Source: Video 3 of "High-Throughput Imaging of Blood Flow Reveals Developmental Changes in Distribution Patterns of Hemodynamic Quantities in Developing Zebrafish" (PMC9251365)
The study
The authors film fluorescent red blood cells in whole, living zebrafish from 2 to 6 days post-fertilization (dpf), using a motorised stage that visits up to 50 mounted fish. They track the cells to estimate flow speed, vessel diameter, hematocrit, blood viscosity and wall shear stress in trunk vessels.

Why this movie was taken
It is the representative recording for 4 dpf (fish #37 of that group). The fish carries Tg(gata1:dsRed), so the signal is red blood cells; vessel walls are not shown. Brightness is displayed in false colour. The fish was kept in phenylthiourea to block pigment, anaesthetised with Tricaine, and embedded on its side in agarose. Single view from a fluorescence stereomicroscope, head left, tail right, dorsal up; vessels at different depths overlap. Recorded at 120 frames per second for 1000 frames (about 8.3 s) and played at real speed; this file has 250 frames, about 0.033 s apart. No scale bar or clock.

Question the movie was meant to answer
How do red blood cells move through the vessels at this stage, and does the movement differ between vessels, along the body or over time?

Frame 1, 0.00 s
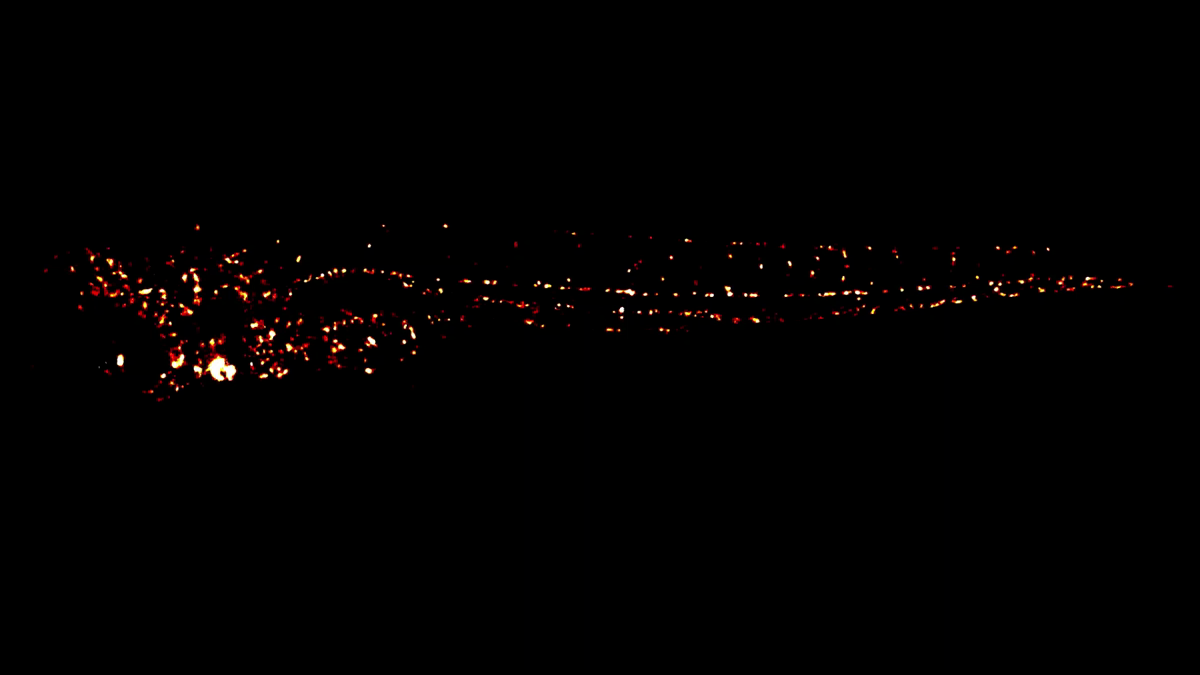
A 4-dpf zebrafish larva runs a closed circulation driven by a two-chambered heart, and dsRed under gata1 control marks the red blood cells it carries. From other work, the atrium fills the ventricle, which ejects blood through the pharyngeal arches to the head and into the dorsal aorta. Aortic blood runs tailward, turns into the caudal vein and returns through the cardinal veins. Side loops climb intersegmental arteries to the dorsal longitudinal vessel and descend intersegmental veins. The recording asks how much of the heart's pulse survives along this route, and whether arteries, veins and small vessels carry cells differently.

Here the circulation is populated out to the tail. Red cells are packed in the dorsal, venous-side part of the heart as a saturated, two-lobed mass, while the ventral part holds almost none; this is probably a full atrium above an emptied ventricle, though one frame cannot confirm the phase of the beat. Along the trunk the cells are sparse enough to resolve singly or in small clusters, forming two files, probably aorta above and axial vein below, that converge near the tail tip. Scattered cells dorsal to them occupy the intersegmental and dorsal longitudinal vessels, while the head and the yolk and gut region hold denser, overlapping networks. A few bright cells lie inside the dark eye, probably in the hyaloid vessels that hug the lens from 2.5 dpf (PMC2169232). Direction and speed cannot yet be read.

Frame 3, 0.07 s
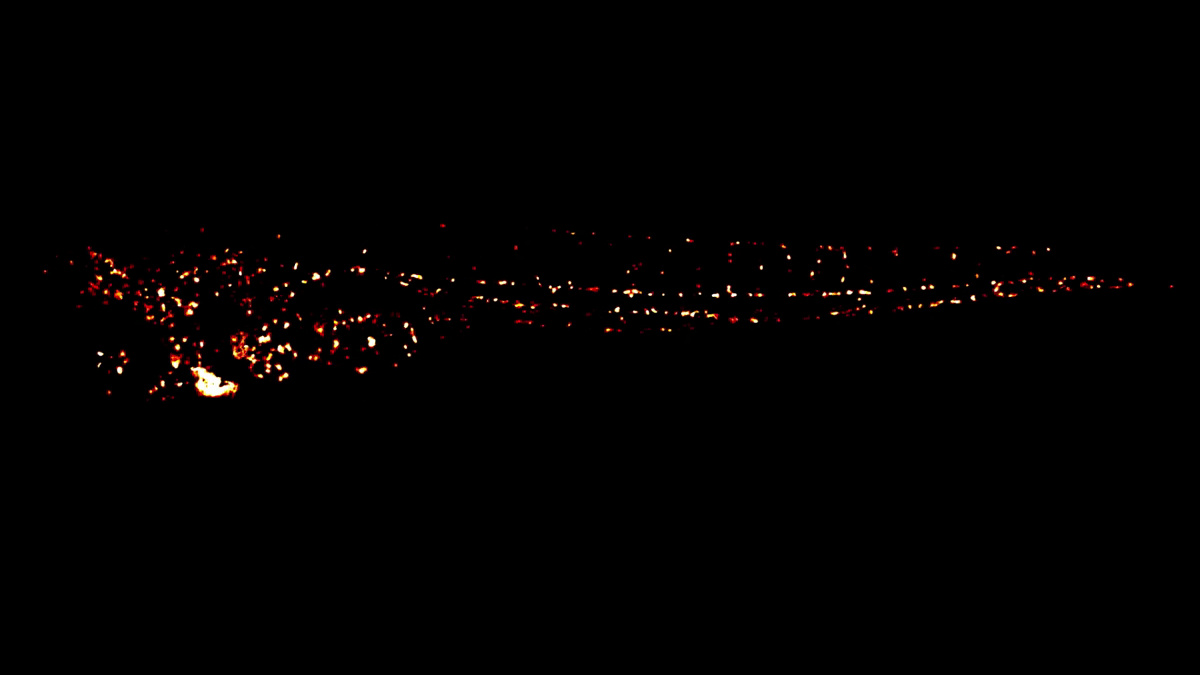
The heart is moving into a new filling phase, probably with the atrium emptying into a relaxing ventricle. Within about 0.03 s the compact two-lobed blood mass becomes a broader pool lying more ventrally, and it stays large at 0.07 s. A looser cluster of red cells then appears dorsal and tailward of this pool, which may be venous blood gathering at the atrial inflow. With no chamber walls visible, those assignments remain tentative.

The trunk is in the low-flow part of the cycle, because aortic cells in the mid-tail shift by only about a cell length or less, as do most in the intersegmental vessels. The anterior trunk aorta moves faster, by about three cell lengths tailward over the same time. The ventral file edges headward, by about a cell length in the trunk, which identifies it as the vein. Whether ejection accelerates the aortic file needs a later phase of the beat.

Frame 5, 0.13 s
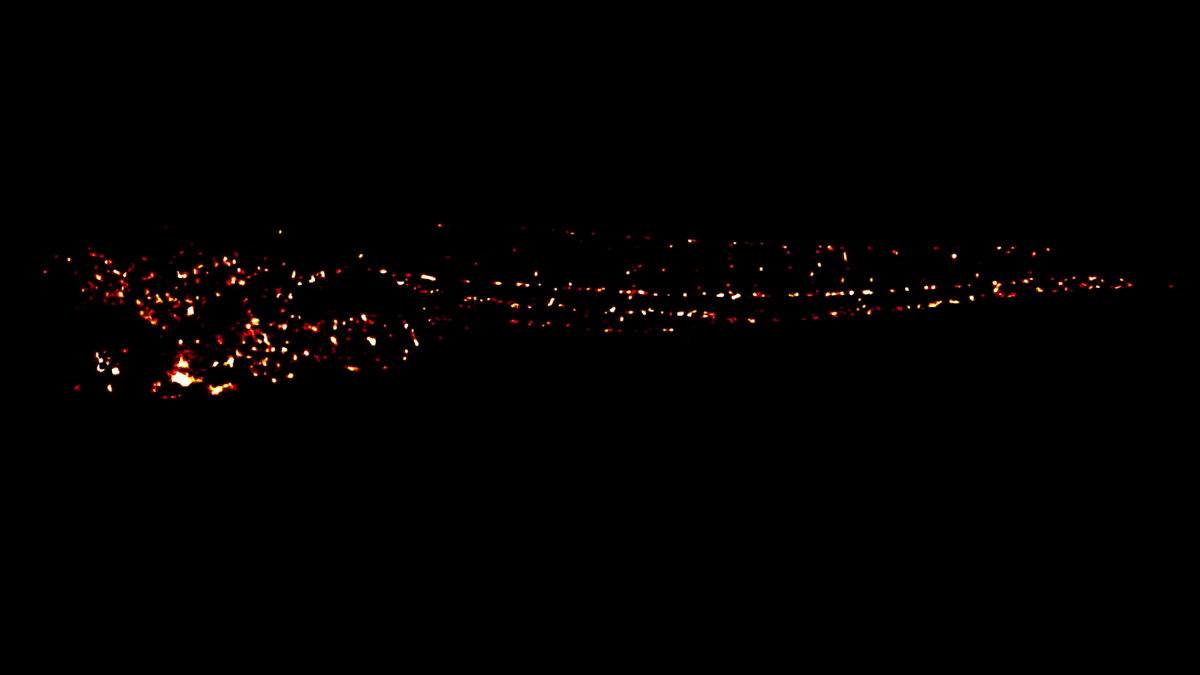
A heart chamber contracts and hands its blood on. The ventral pool of red cells holds its size until about 0.10 s, then within a single frame breaks into a compact mass further headward, a smaller one dorsal to it, and a thin ventral remnant. That abrupt shift, after a steady phase, fits ventricular ejection toward the bulbus arteriosus, with the remnant being blood left behind. Atrial emptying into a more headward ventricle fits too, so the earlier assignment of the pool to a filling ventricle stays open. Meanwhile the cluster dorsal and tailward of the heart loosens, and cells appear between it and the heart, probably venous blood moving in.

The trunk shows no surge yet. One bright cluster in the anterior aorta slides steadily tailward, supporting that file as arterial, while mid-tail and intersegmental cells barely move. If this was ejection, the aorta should speed up very soon; if atrial emptying, only after a further delay.

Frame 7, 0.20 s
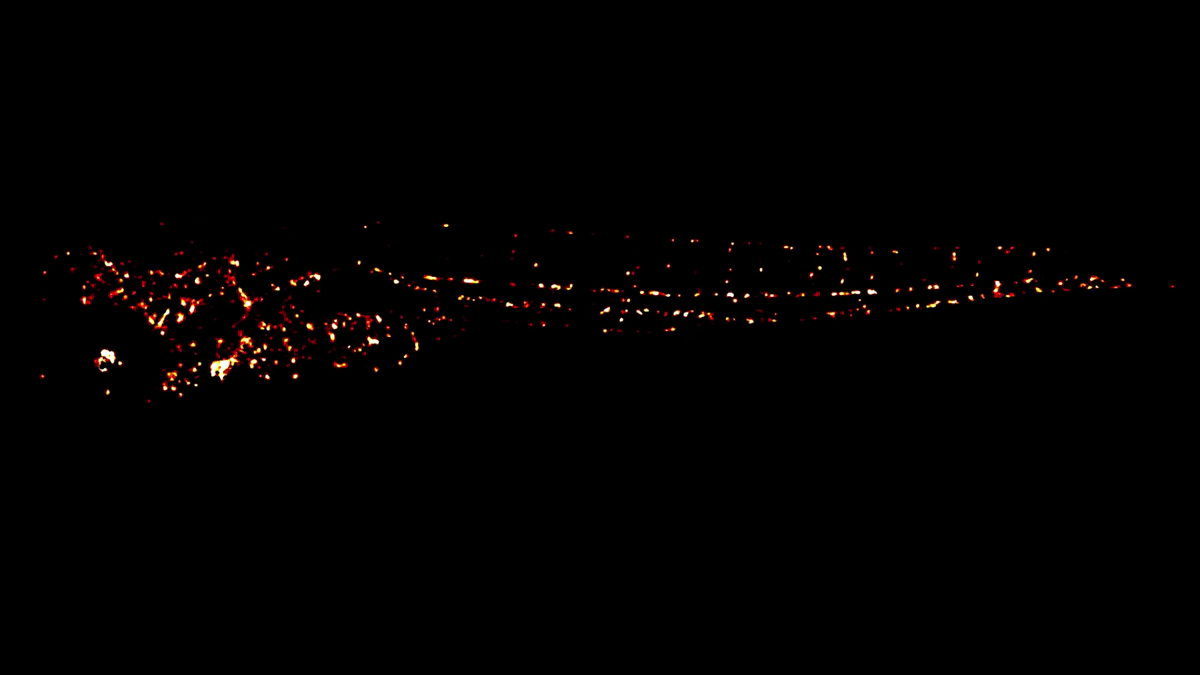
The heart has emptied its compact blood mass and is refilling from the venous side. The mass is gone by 0.17 s, leaving scattered cells, and no comparable pool has formed further headward. This favours ventricular ejection into the pharyngeal arches over atrial emptying. A small column of red cells then appears tailward of the emptied site and by 0.20 s has grown into a dense pool, with a tapering trail running dorsally and tailward. This is probably the atrium filling from the cardinal veins while the ventricle contracts or begins to relax.

The ejected pulse now runs down the aorta. Short streaks of red cells appear in the head vessels dorsal to the heart, probably fast-moving arterial cells blurred within an exposure, though cells in single file would look similar. Aortic cells in the trunk more than double their step by 0.20 s. The mid-tail aorta quickens in the same two frames, from about a quarter of a cell length per frame to more than half, so the pulse reaches the tail with little delay but much less motion. Most intersegmental cells still move little, and the vein shows no comparable surge.

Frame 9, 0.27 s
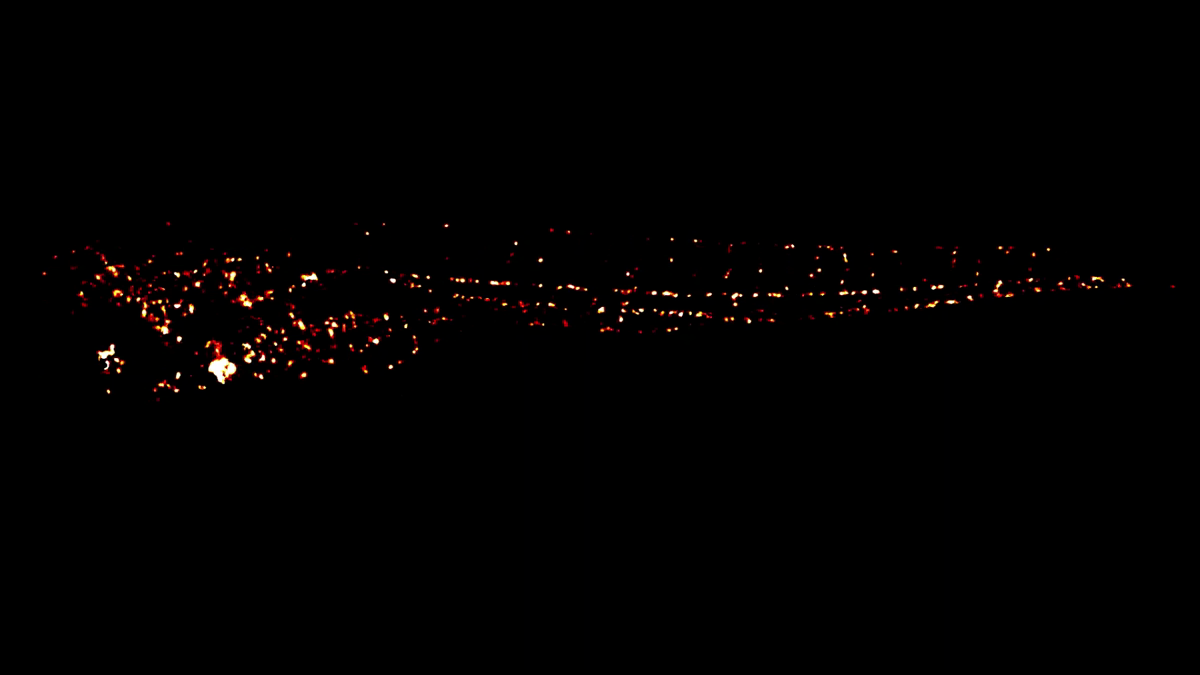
The heart's venous-side chamber, probably the atrium, is still filling, but more slowly. Its red-cell pool expands most by 0.23 s and then only rounds out, while the dorsal-tailward trail that fed it breaks into separate cells. By 0.27 s a curved string of cells meets the pool from its dorsal side, perhaps a second venous inflow, though an overlying vessel would look the same. The scattered cells headward of the pool thin out, and no dense pool has formed there, so the ventricle has probably not yet refilled.

The arterial surge is fading. The head streaks are replaced by compact cells, which supports motion blur during fast flow. Clusters in the anterior aorta keep sliding tailward, but cover less distance in the second step than the first. Mid-tail aortic cells make their largest step of the beat by 0.23 s, about three-quarters of a cell length, one frame after the trunk has peaked, and then slow too. The pulse is therefore slightly delayed and strongly reduced along the aorta, but not lost.

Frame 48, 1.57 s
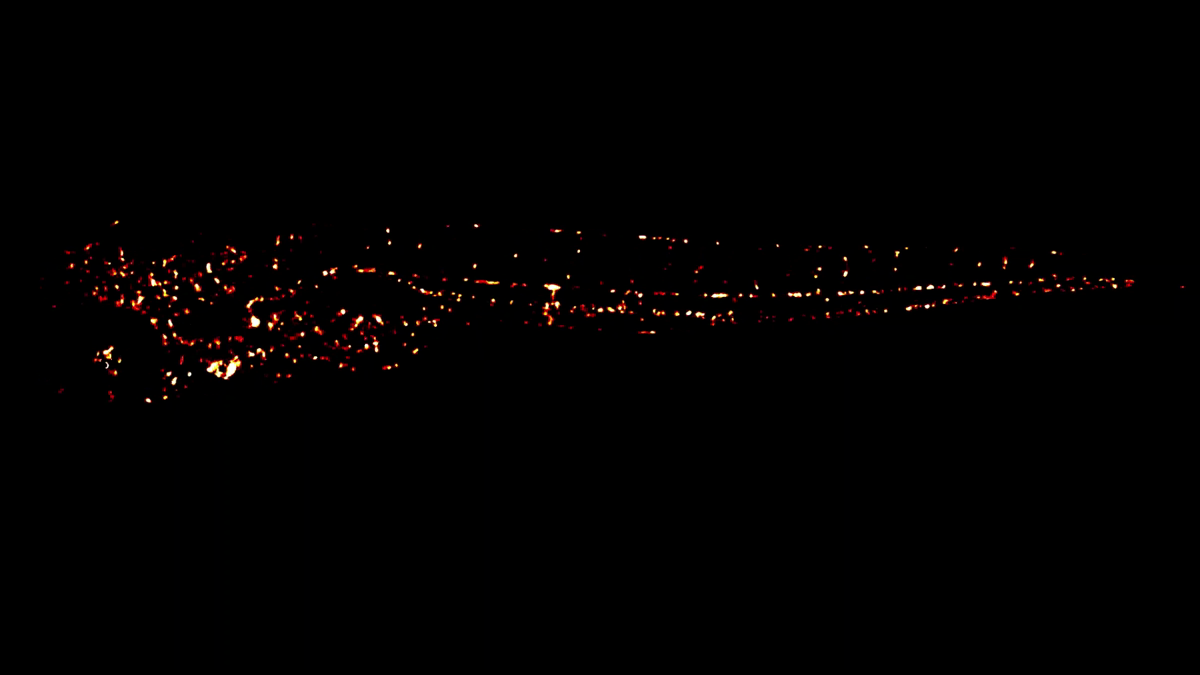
The heart repeats the same two-step transfer about every 0.27 s, roughly 3.7 beats per second, so about five beats separate these states. The venous-side chamber fills to a dense pool by 1.33 s, then thins as red cells stream ventrally and headward. By 1.40 s a larger pool has formed there, holds through 1.43 s, then splits headward and disperses by 1.53 s as the first site starts refilling. Atrial filling, rapid ventricular filling, ejection and atrial refilling best explain this order; the ventral pool at 0.03–0.10 s was therefore probably the filled ventricle, making atrial emptying the weaker reading of its break-up.

The aorta follows this rhythm well into the tail. In the anterior aorta a cluster creeps tailward while the ventricle fills and advances in larger steps once it ejects. Mid-tail cells slow from 1.33 s to the full-ventricle stage and speed up again nearly threefold by 1.57 s, yet advance only about three to four cell lengths in the whole beat. Flow there is slower but still pulsed, while the axial vein moves headward with little change of speed.

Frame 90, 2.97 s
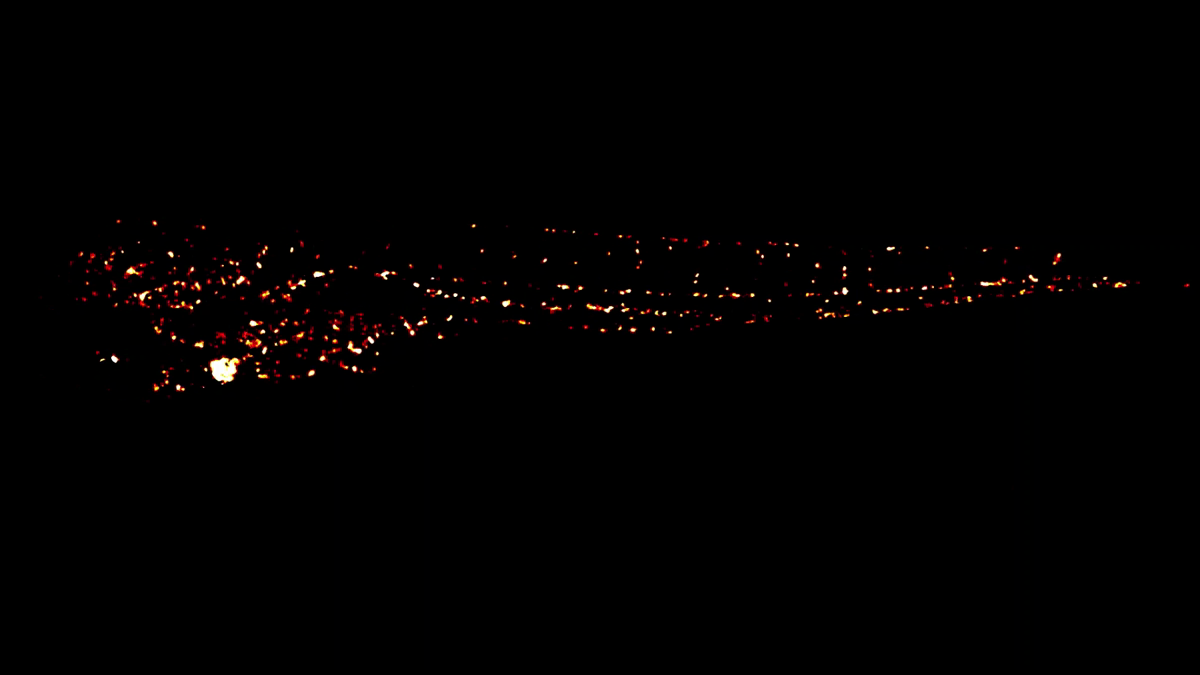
The heart is holding a steady rhythm, so the denser atrial pool at 2.97 s than at 1.57 s reflects a later moment of filling, not a fuller circulation. The atrial pool peaks at about 2.70 and 2.97 s, on the same 0.27 s period as the 1.33 s peak, with no visible slowing. Filling gradually builds the atrial pool over somewhat more than 0.1 s, whereas its blood moves to the ventricle within one or two frames, as expected if active atrial contraction drives the transfer. The ventricular pool holds briefly, then breaks up headward while a small atrial cluster is already re-forming, so atrial refilling overlaps ejection.

Trunk vessels remain perfused to the tail, and flow there keeps the beat. Aortic cells in the mid-tail advance about three to four cell lengths between 2.70 and 2.97 s, nearly stopping for none of it but moving two to three times faster after ejection than while the ventricle fills. The axial vein carries cells the opposite way, headward and almost evenly. The artery therefore delivers a reduced pulse to the tail, which the venous return no longer shows.

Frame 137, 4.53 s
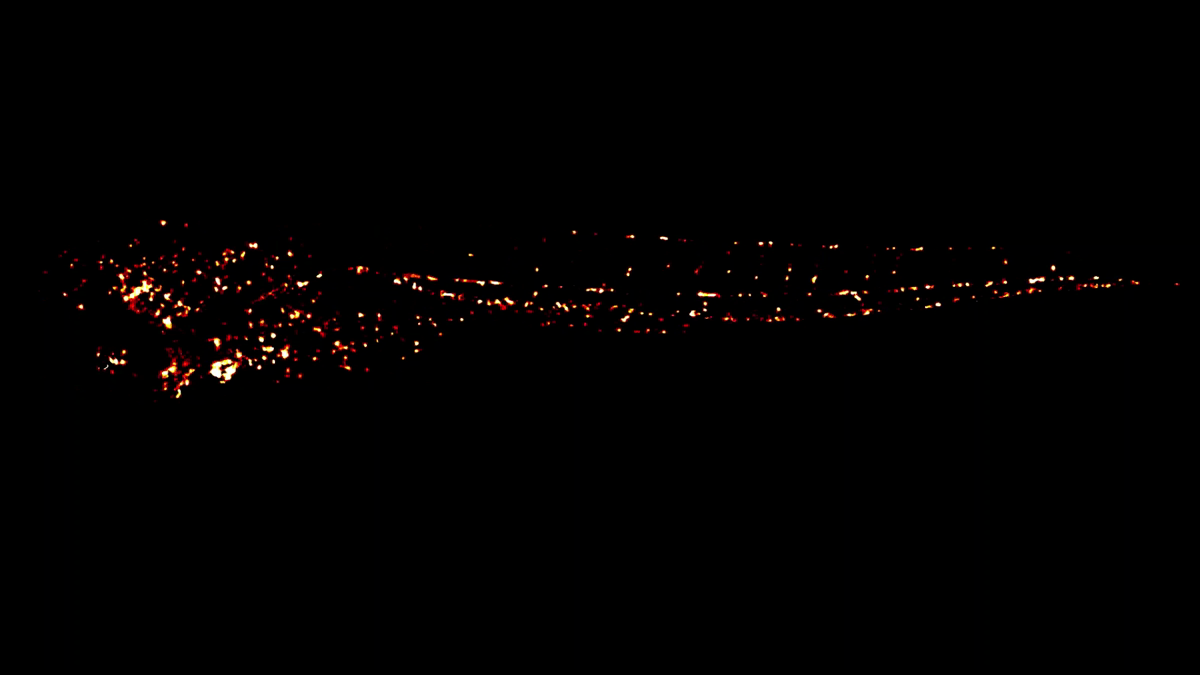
The heart keeps up its two-step pumping with no clear change in rate. At 4.53 s the venous-side chamber is slightly fuller than at 4.27 s because the two moments catch the filling at slightly different stages of a beat of about 0.27 s. The atrium fills here as a ring or open C of red cells around a dark centre, unlike the nearly solid pool at 2.97 s. Probably incoming cells swirl along the wall around a plasma-rich core, or fewer cells arrived. Because the ventricle still receives a large, dense pool, weaker filling is not shown.

A small loop of red cells in the eye, probably hyaloid vessels around the lens, gains cells while the ventricle fills and thins out by 4.53 s. One such change cannot tell a pulse-driven shift from an uneven supply of cells to a small vessel. The anterior aorta also carries elongated strings tailward after ejection. Mid-tail aortic cells advance about three to four cell lengths through the beat, more than doubling their speed after ejection, so the pulse is strongest near the heart but persists in the tail.

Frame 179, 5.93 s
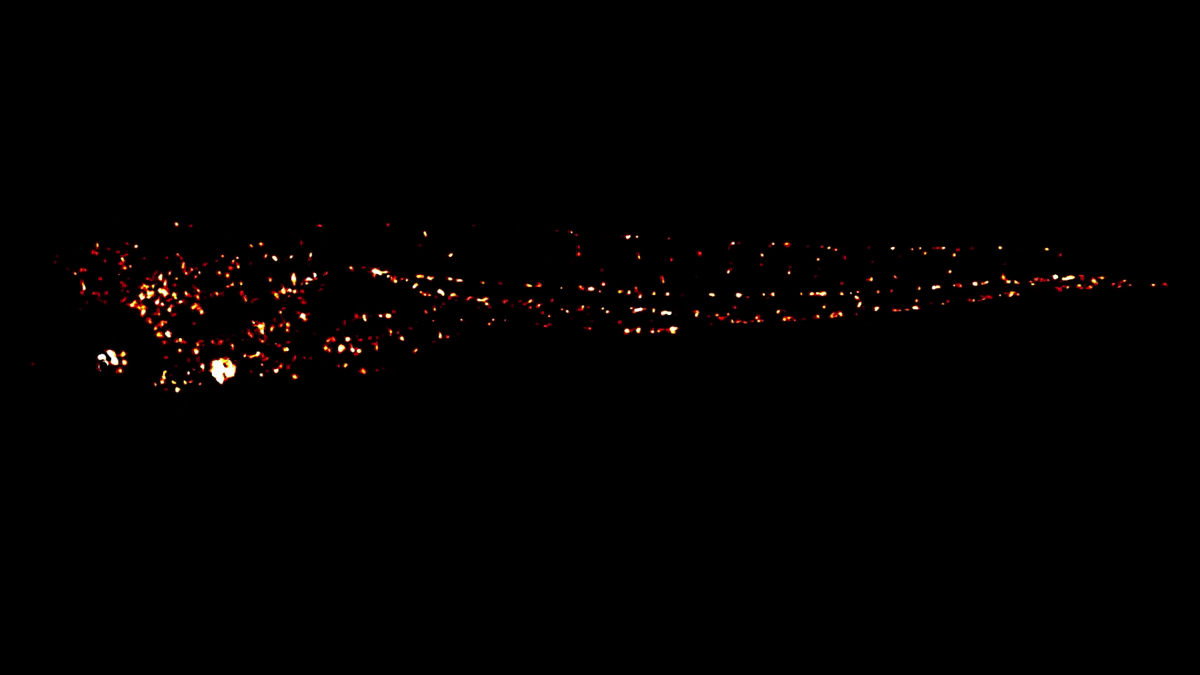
The heart is still beating about every 0.27 s, with the atrium nearly solid with red cells at 5.67 s and almost so again at 5.93 s. Within this one filling, the atrium goes from a ring of cells around a dark centre at 5.87 s to a dense pool. The open C at 4.53 s was therefore probably an earlier filling stage, so the idea that fewer cells had arrived weakens.

Venous return looks gated by the beat. Red cells gather dorsal and tailward of the heart as atrial blood moves into the ventricle, then enter as a narrow column at 5.83 s, once the ventricle has ejected. Probably the contracting atrium holds back inflow and its relaxation admits it.

Trunk vessels stay perfused to the tail. Mid-tail aortic cells advance about three to four cell lengths through this beat, slowest while the ventricle is full and fastest just after ejection. The arterial pulse thus still reaches the tail, at a small fraction of its speed in the anterior aorta.

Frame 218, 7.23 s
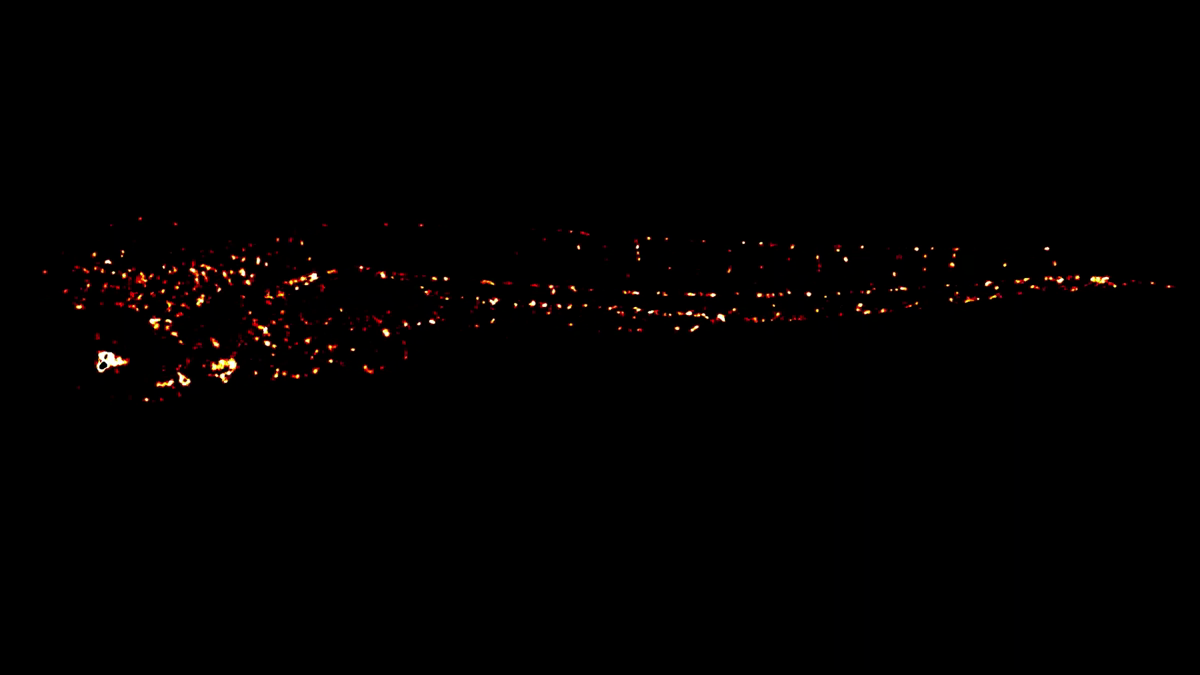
The heart sustains the same stroke at about 0.27 s per beat, with no sign of slowing. The atrium holds only an open ring of cells at 7.23 s because it has just begun refilling, earlier in the beat than the dense pool at 5.93 s. Venous cells again gather dorsal and tailward while the ventricle is full, then enter after ejection, supporting beat-gated return.

This ejection clears nearly all visible red cells from the ventricle's site by 7.20 s. Cells shift headward at 7.17 s, with a faint smear above them that probably marks fast cells leaving, and a string and small loop of cells remain headward of the ventricle at 7.23 s, probably in the bulbus arteriosus. Cells in the most anterior aorta stretch into streaks at 7.20 s, so the surge arrives there within one or two frames.

The loop in the eye gains red cells between 6.97 and 7.23 s, straight through ejection, which argues against a simple beat-by-beat emptying of the hyaloid vessels. Mid-tail aortic cells advance about three to four cell lengths within this beat and again speed up more than twofold after ejection, fitting a slow but pulsed distal aorta.

